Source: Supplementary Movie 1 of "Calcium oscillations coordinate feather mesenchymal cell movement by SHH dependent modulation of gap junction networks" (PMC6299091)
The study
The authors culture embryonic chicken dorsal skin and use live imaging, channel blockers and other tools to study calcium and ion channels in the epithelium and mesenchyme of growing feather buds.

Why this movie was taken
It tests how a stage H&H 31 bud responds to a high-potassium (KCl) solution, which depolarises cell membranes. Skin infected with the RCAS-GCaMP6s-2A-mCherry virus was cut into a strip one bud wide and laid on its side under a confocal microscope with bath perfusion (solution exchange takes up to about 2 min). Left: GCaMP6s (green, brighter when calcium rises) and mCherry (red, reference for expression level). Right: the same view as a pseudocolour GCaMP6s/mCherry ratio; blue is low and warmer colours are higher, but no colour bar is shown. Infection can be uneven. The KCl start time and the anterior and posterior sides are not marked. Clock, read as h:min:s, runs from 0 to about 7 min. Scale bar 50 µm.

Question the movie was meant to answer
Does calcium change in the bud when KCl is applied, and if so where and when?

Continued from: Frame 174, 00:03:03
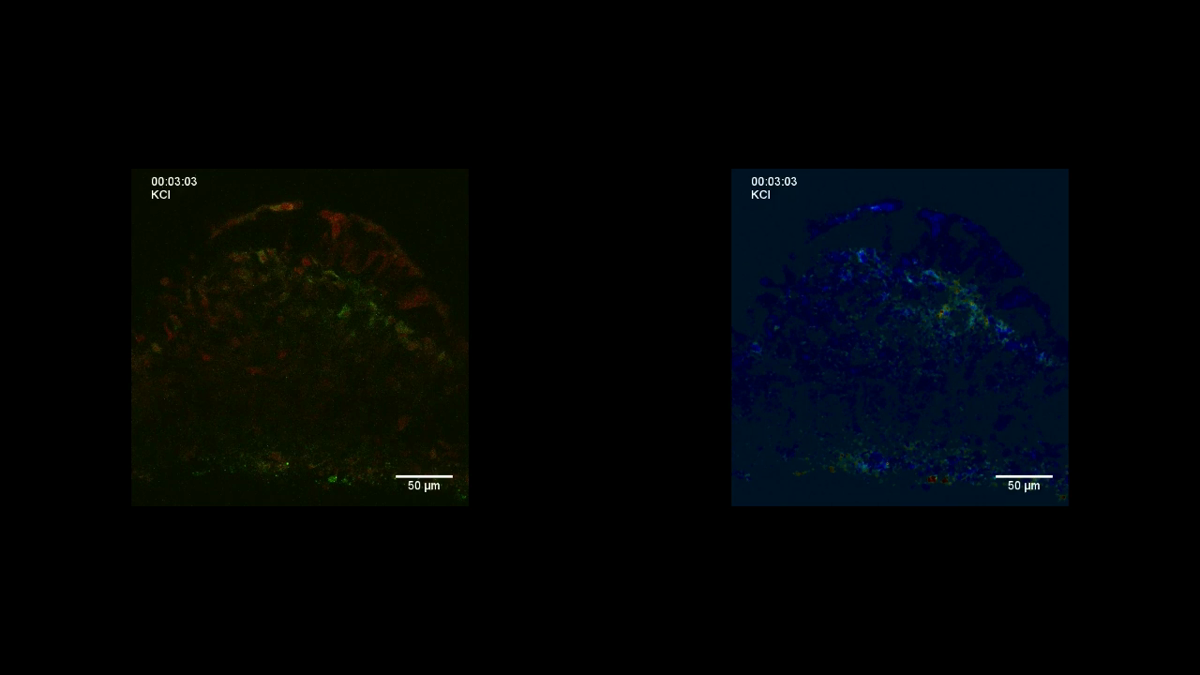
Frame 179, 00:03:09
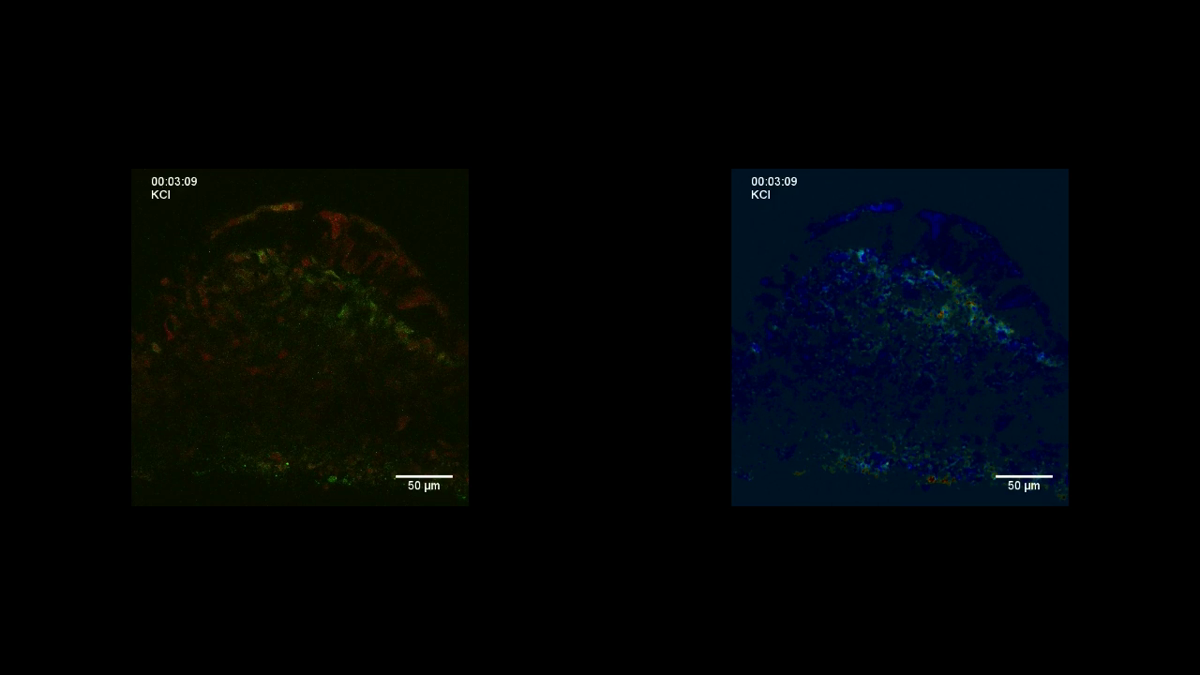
The KCl response is still growing, but its climb is beginning to slow. Between 3:03 and 3:09 the shoulder's GCaMP6s/mCherry ratio edges up to about 2.2 times its level before KCl and its deeper hot spot to about 3.6 times, while the lower flank and the adjoining core reach about 2 times and the group beneath the apex also about 2 times. GCaMP6s brightens in these cells, which supports real calcium gain.

The band now looks longer and broader, but the cells at its edges have been rising since the same moment as the first bright ones and simply gain less. All these regions passed half of this level within a few seconds of each other. That fits a depolarisation shared by the tissue, with cells differing in how much calcium they admit. Gap-junctional coupling faster than the scan interval of about three seconds could also keep them in step, but slow outward spread from the shoulder is unlikely. Continued elevation without clear recovery suggests calcium supply still matches or exceeds pumping.

On the opposite flank the mesenchyme is raised only by about a fifth. The labelled epithelium stays low.

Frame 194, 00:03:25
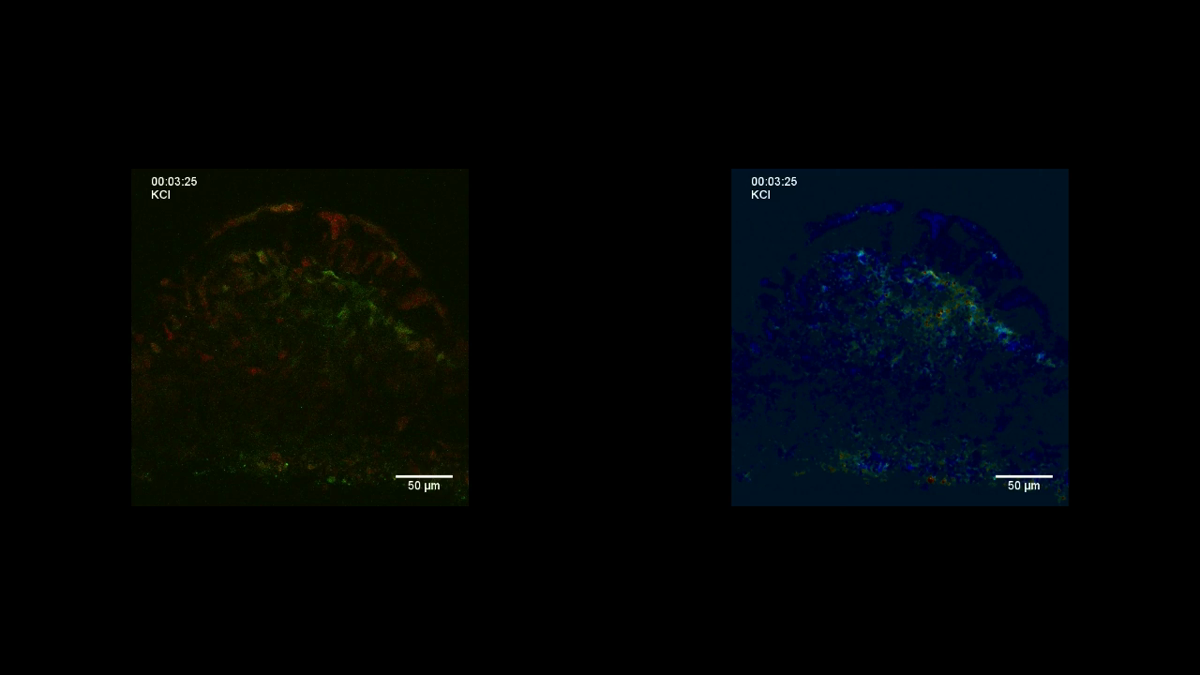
The mesenchyme reaches its peak calcium in this interval, about 80 seconds after the KCl label appeared. The shoulder's GCaMP6s/mCherry ratio climbs to about 2.5 times its level before KCl and levels off from 3:16 to 3:25. The lower flank and the adjoining core crest within a few seconds of it, at about 2.4 and 2.2 times. The core patch therefore looks broader at 3:25 because it has reached its own smaller maximum, not because the response has moved inward. A thin, elongated cell at the band's upper edge follows the same course, with GCaMP6s bright along it.

A plateau means calcium entry, perhaps with ER release, has come into balance with pumping, as expected while KCl holds membranes depolarised. The simultaneous crest across the depth of the tissue also argues against slow potassium diffusion into the core setting the timing. Dim mCherry leaves the deep limit of the response uncertain.

A small site in the epithelium over this shoulder fluctuates from about 3:12, with one strong point at 3:25. So isolated epithelial cells may respond or fire by themselves, but the layer as a whole stays low, and the opposite flank has returned nearly to its earlier level.

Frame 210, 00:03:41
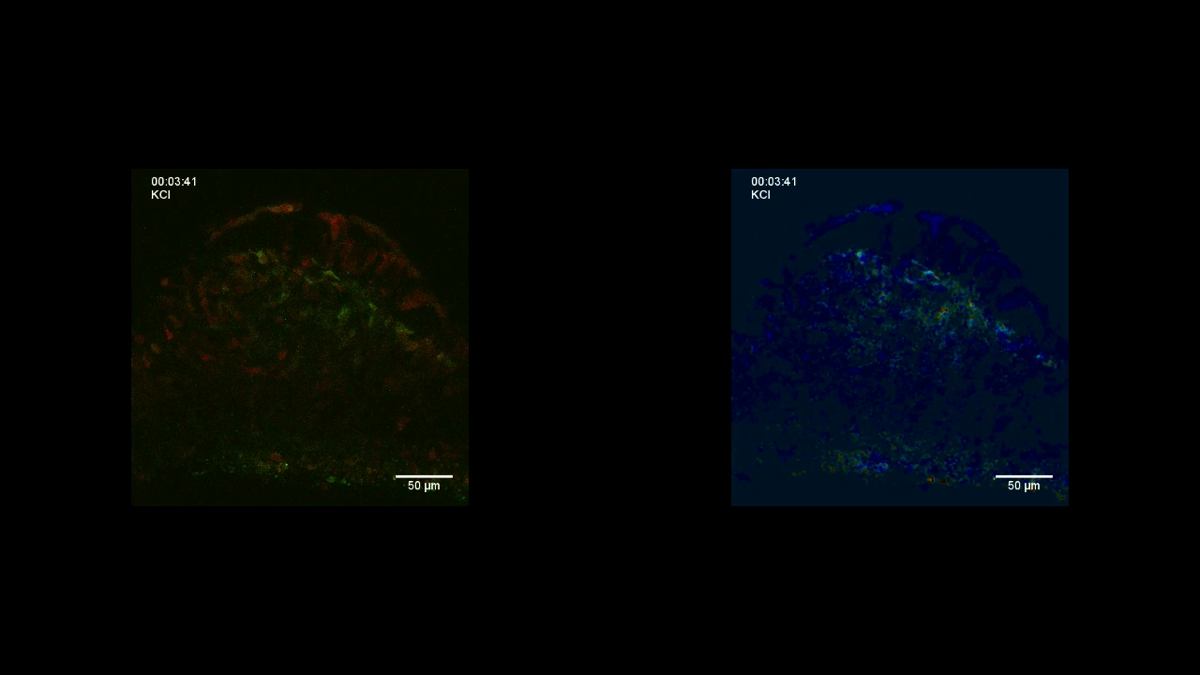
The mesenchyme has passed its peak and is lowering its calcium while the KCl label is still on. Between 3:25 and 3:41 the shoulder's GCaMP6s/mCherry ratio falls from about 2.5 to 2.2 times its level before KCl, which is a fifth of the rise, and the fall is steady rather than flicker. The lower flank has already lost about a third of its rise, whereas the group beneath the apex holds its level, so cells that rose together recover at different rates. With potassium still being supplied, a decline fits calcium channels inactivating under prolonged depolarisation, ER stores running down or pumps catching up.

The epithelial site over this shoulder behaves differently: it peaks sharply at 3:28, with GCaMP6s itself bright, weakens by 3:31 and is back to baseline by about 3:38. This cell can clearly raise calcium and clear it within seconds, while the mesenchyme below stays loaded. Its neighbours remain low, so this looks more like a local, perhaps spontaneous, transient than a sustained epithelial response to depolarisation.

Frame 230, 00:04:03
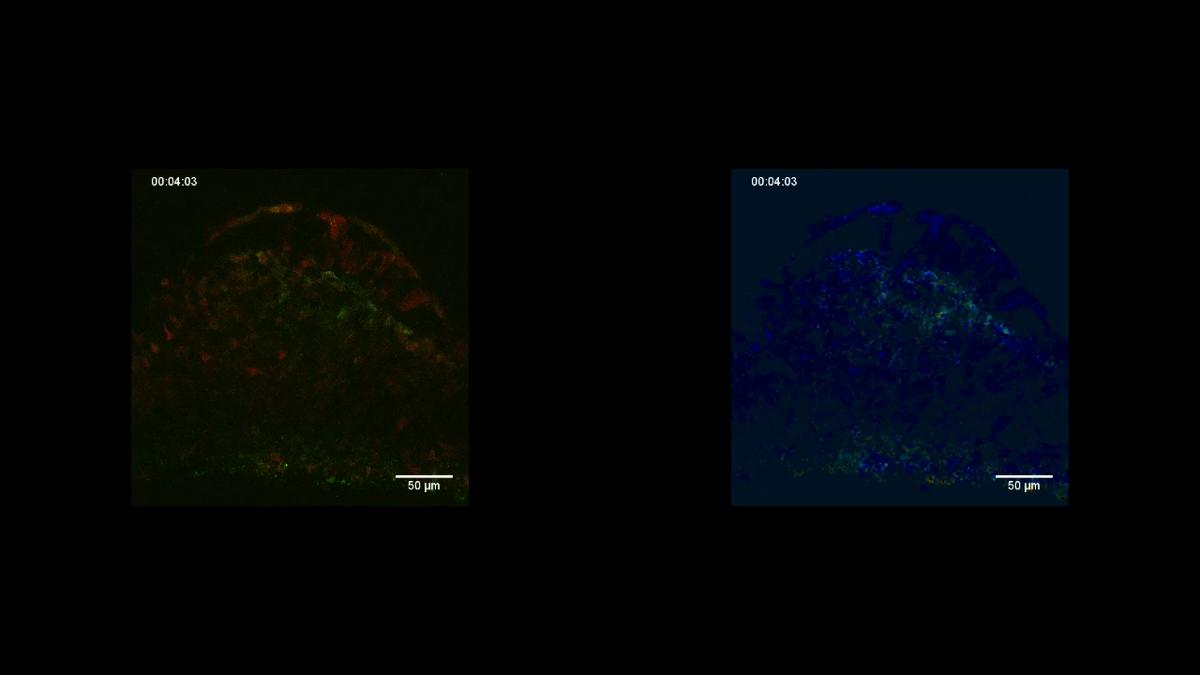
The shoulder mesenchyme keeps lowering its calcium at a steady pace, and most of this decline happens while KCl is still marked. Its GCaMP6s/mCherry ratio falls from about 2.2 to 1.85 times its level before KCl between 3:41 and 4:03, so about two-fifths of the rise is now gone. GCaMP6s dims there while mCherry does not fall, so loss of focus is unlikely. The mesenchyme beneath the apex, which had held its level, now falls as well but remains clearly raised.

The KCl label disappears between 4:00 and 4:03, probably marking the switch to washout. Because exchange is slow, potassium should still be high around the cells, so repolarisation probably does not explain the fall so far. Slow inactivation of calcium channels, shrinking ER release or stronger pumping are better candidates. Recovery is uneven: the lower flank has lost more than half of its rise, while the deeper hot site keeps nearly three-quarters. Cells that loaded together therefore differ in remaining calcium supply or in pumping. The labelled epithelium stays low.

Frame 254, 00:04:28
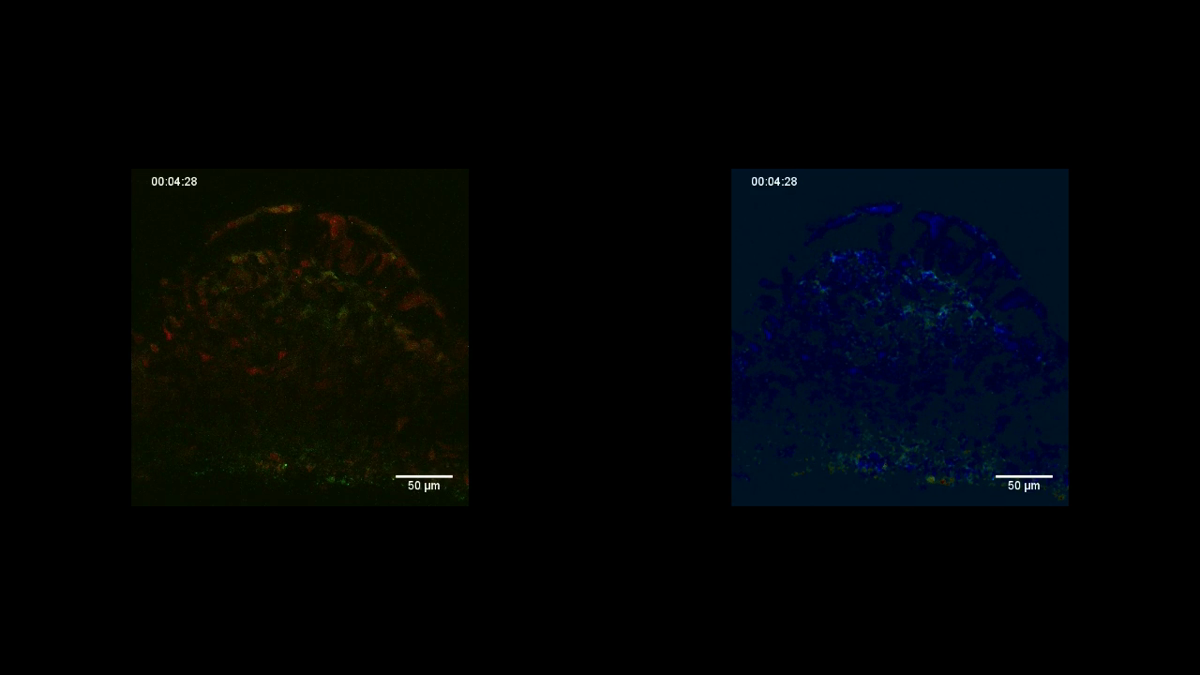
The shoulder mesenchyme goes on clearing its calcium at about the same rate as before the KCl label went off, so washout produces no visible step. Its GCaMP6s/mCherry ratio falls from about 1.85 to 1.5 times its level before KCl by 4:28, leaving about a third of the rise. Falling potassium should let membranes repolarise and close voltage-gated channels, but the unbroken slope suggests that the processes which began the recovery, such as channel inactivation, still contribute.

Recovery remains uneven. The lower flank has lost most of its rise, whereas the elongated upper-edge cell, the deeper site and the adjoining core keep around two-fifths, so cells probably differ in remaining calcium supply or pumping. One cell on the lower flank briefly goes the other way: its GCaMP6s climbs from about 4:00, peaks at 4:12 and has fallen back by 4:22 to 4:25, a single-cell transient on top of the decline.

The epithelium is not entirly silent either. Over this shoulder a patch of its outer layer is slightly raised at 4:22 to 4:25, and the cell that flashed at 3:28 is rising again by 4:28, while the rest of the layer stays low.

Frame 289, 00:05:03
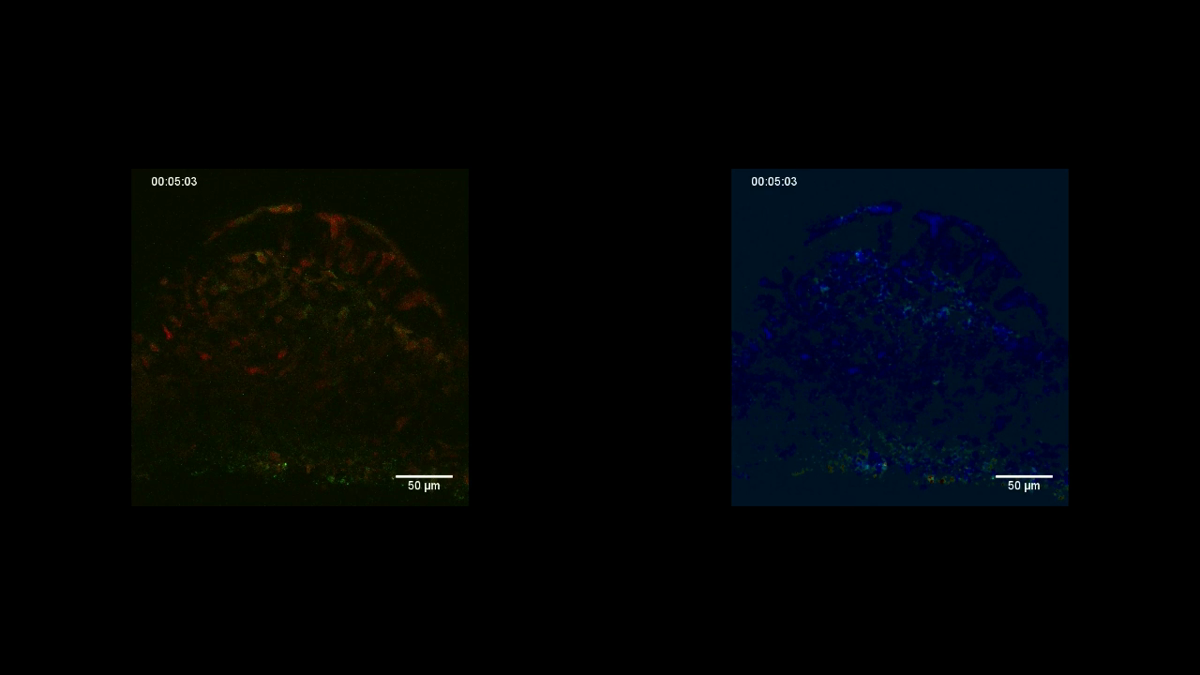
The shoulder mesenchyme keeps returning toward resting calcium, now more slowly as its last loaded cells clear. The deeper site is still strongest at 4:34, then weakens to 4:57. The elongated upper-edge cell fades from about 4:41, and its GCaMP6s dims. By 5:03 the shoulder is only about a fifth above its level before KCl. This recovery fits potassium washing out, membranes repolarising and voltage-gated channels closing while pumps clear calcium. Because these cells take tens of seconds longer than the lower flank, a little entry or ER release probably persists, though slow potassium washout from the deeper tissue could also delay them.

The epithelial cell over this shoulder that flashed during KCl fires again: its GCaMP6s roughly doubles at 4:31, dips, rises once more at about 4:41 and is back to baseline by 4:48. Repeated brief transients in one cell while the layer around it stays low look like independent activity rather than a delayed KCl response.

On the far side of the apex, small mesenchymal sites also behave independently. One group just beneath the epithelium rises from about 4:44 and is highest near 5:00, and a second site lower on that side is briefly raised near 4:44. Their neighbours do not follow, so these are probably weak local transients.

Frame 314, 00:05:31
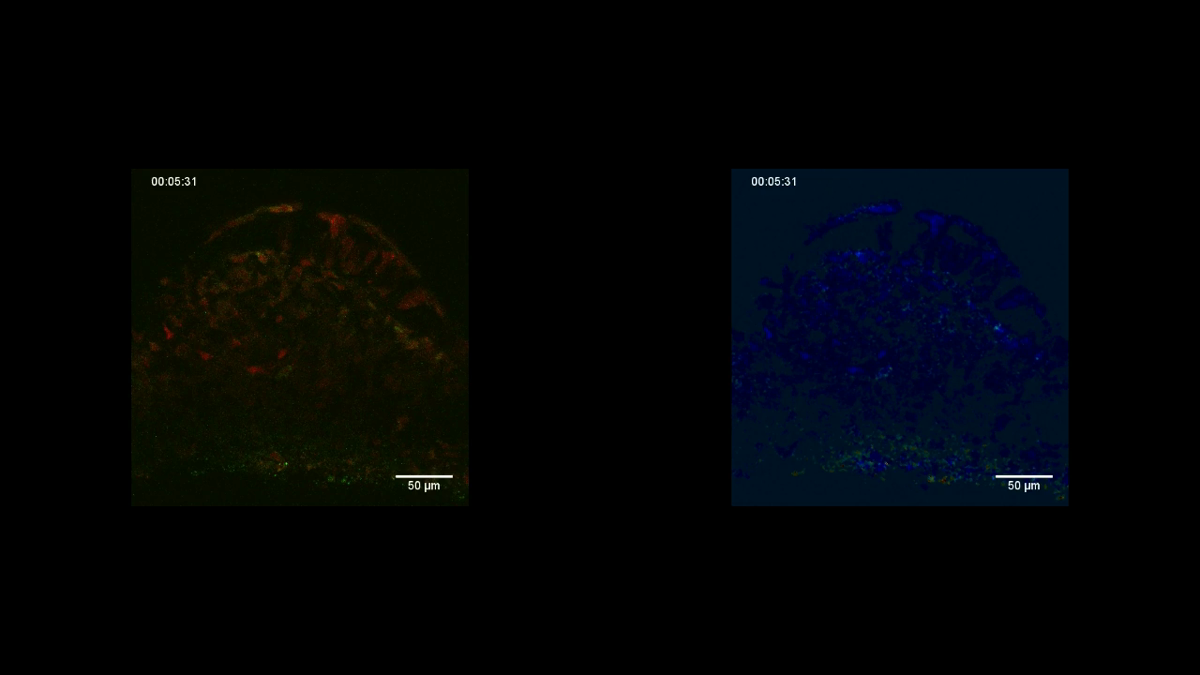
The shoulder mesenchyme has now completed its return to the calcium level it had before KCl. Its remaining raised points still flicker along the shoulder and adjoining core until about 5:22, then thin out, and by 5:31 its average GCaMP6s/mCherry ratio matches the earlier baseline. No second bud-wide rise follows, so the KCl response is reversible: as potassium washes out, calcium entry probably shuts down and pumps remove the last of the load.

On the far side of the apex, the second and lower of the two mesenchymal sites now fires clearly. Its GCaMP6s is brightest at 5:06 to 5:10, nearly double its earlier level, and is back down by 5:19, while mCherry stays steady. The group just beneath the apical epithelium only flickers meanwhile, so neighbouring sites are active at different times, probably as independent transients. On the lower shoulder flank, one small site stays modestly raised from 5:12 and is still bright at 5:31, so it may be a cell resuming independent activity. A deeper core patch at 5:31 is too brief to interpret. The labelled epithelium stays low.

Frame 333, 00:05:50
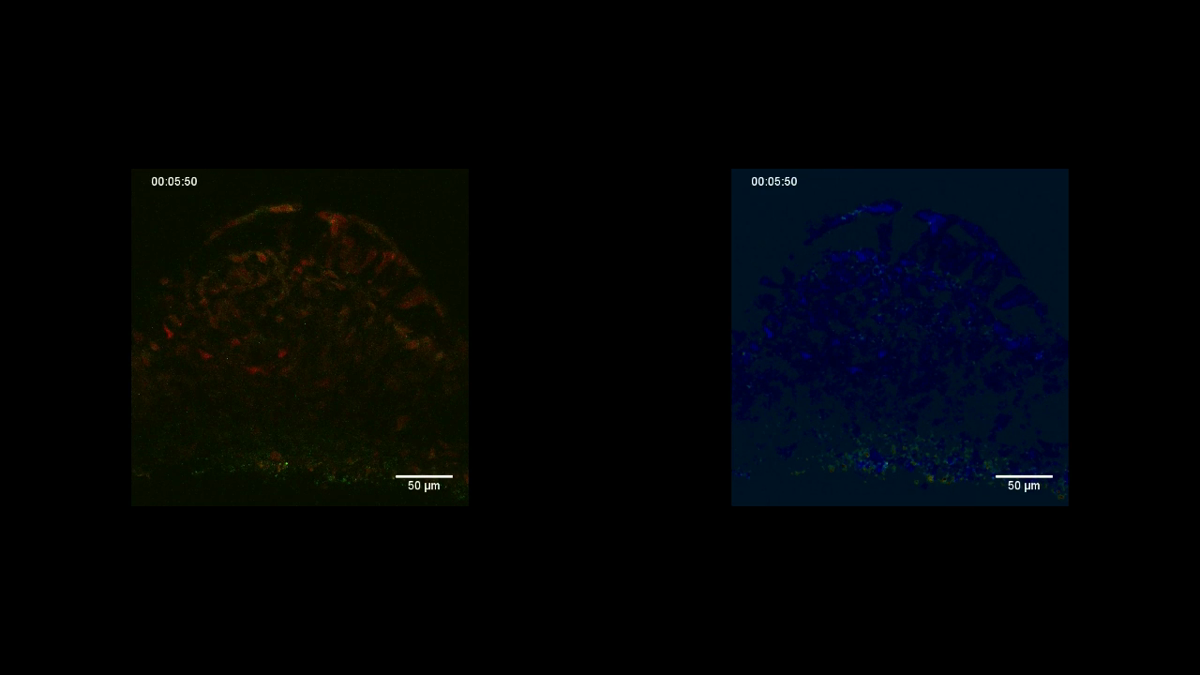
The bud mesenchyme is back at resting calcium about 1 min 50 s after the KCl label disappeared, with no rebound. The shoulder and adjoining core show only weak, shifting points in the GCaMP6s/mCherry ratio, no larger than the flicker between frames. Pumps are therefore probably balancing a small leak again, with voltage-gated entry closed.

The lower-flank site that brightened at 5:31 is already weaker by 5:38 and near baseline by 5:47 to 5:50, and its GCaMP6s dims while mCherry remains. It was probably a brief local transient rather than a leftover KCl load. The deeper core patch I called too brief to interpret is still visible at 5:38, faint at 5:44 and then gone, so it too may have been a real transient, although dim mCherry leaves some doubt.

In the epithelium on the far side of the apex, a few points rise slightly from 5:38, are clearest at 5:47 and remain weak at 5:50. This could be sporadic local activity or noise; the layer as a whole stays low.

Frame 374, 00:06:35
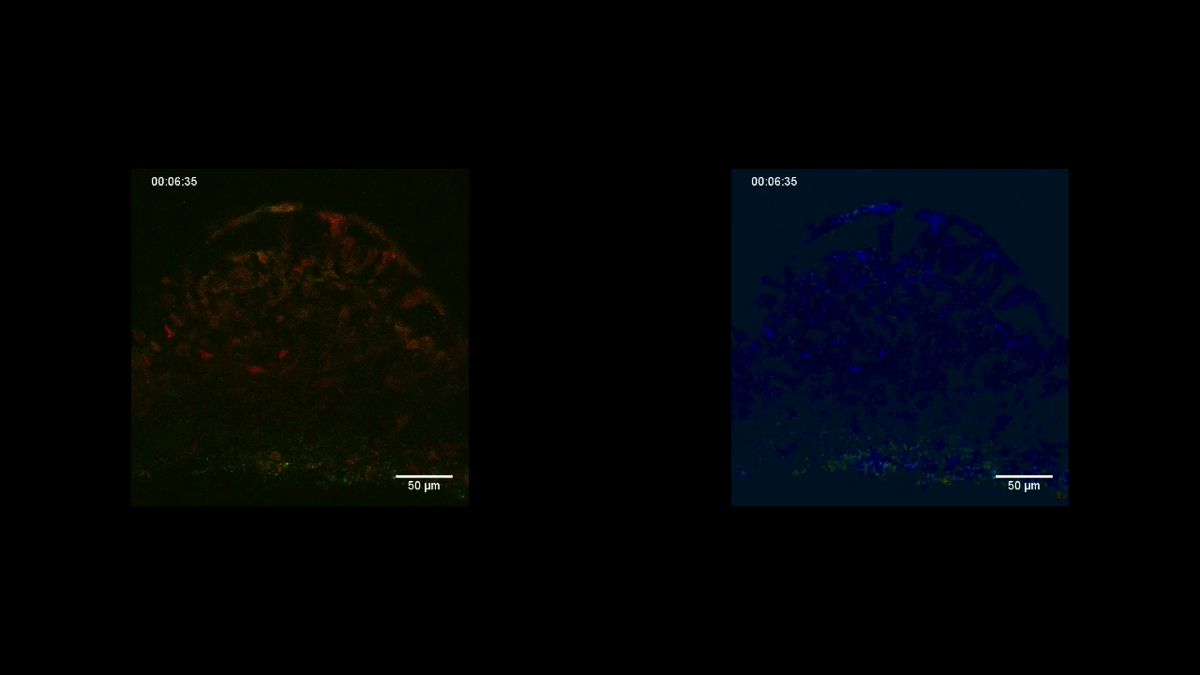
The bud mesenchyme stays quiet more than two and a half minutes after the KCl label disappeared, and its GCaMP6s/mCherry ratio now settles below where it was before KCl, by about a fifth in the shoulder and adjoining core. GCaMP6s itself is only slightly lower, while mCherry has crept up. The cells may be holding calcium below its earlier level, for example if some resting entry remains reduced, but a slow change in focus or in the two reporters could give the same result. The epithelial ratio is unchanged, which argues against uniform bleaching of GCaMP6s. There is no delayed wave or rebound.

Individual cells still appear active. A small patch on the lower shoulder flank is raised at 5:57, weaker at 6:03 and gone by 6:09. At the apex, one epithelial cell brightens in GCaMP6s from about 5:54, is highest at 6:00 to 6:03 and returns to baseline by 6:16. A single core site is raised from 6:09 and near baseline by 6:35. Neighbours follow none of these, so they look like isolated transients.

The weak epithelial points on the far side of the apex recur in the same stretch through 6:35, but averaged over that stretch the ratio is no higher than before KCl, so at most they are low local activity.

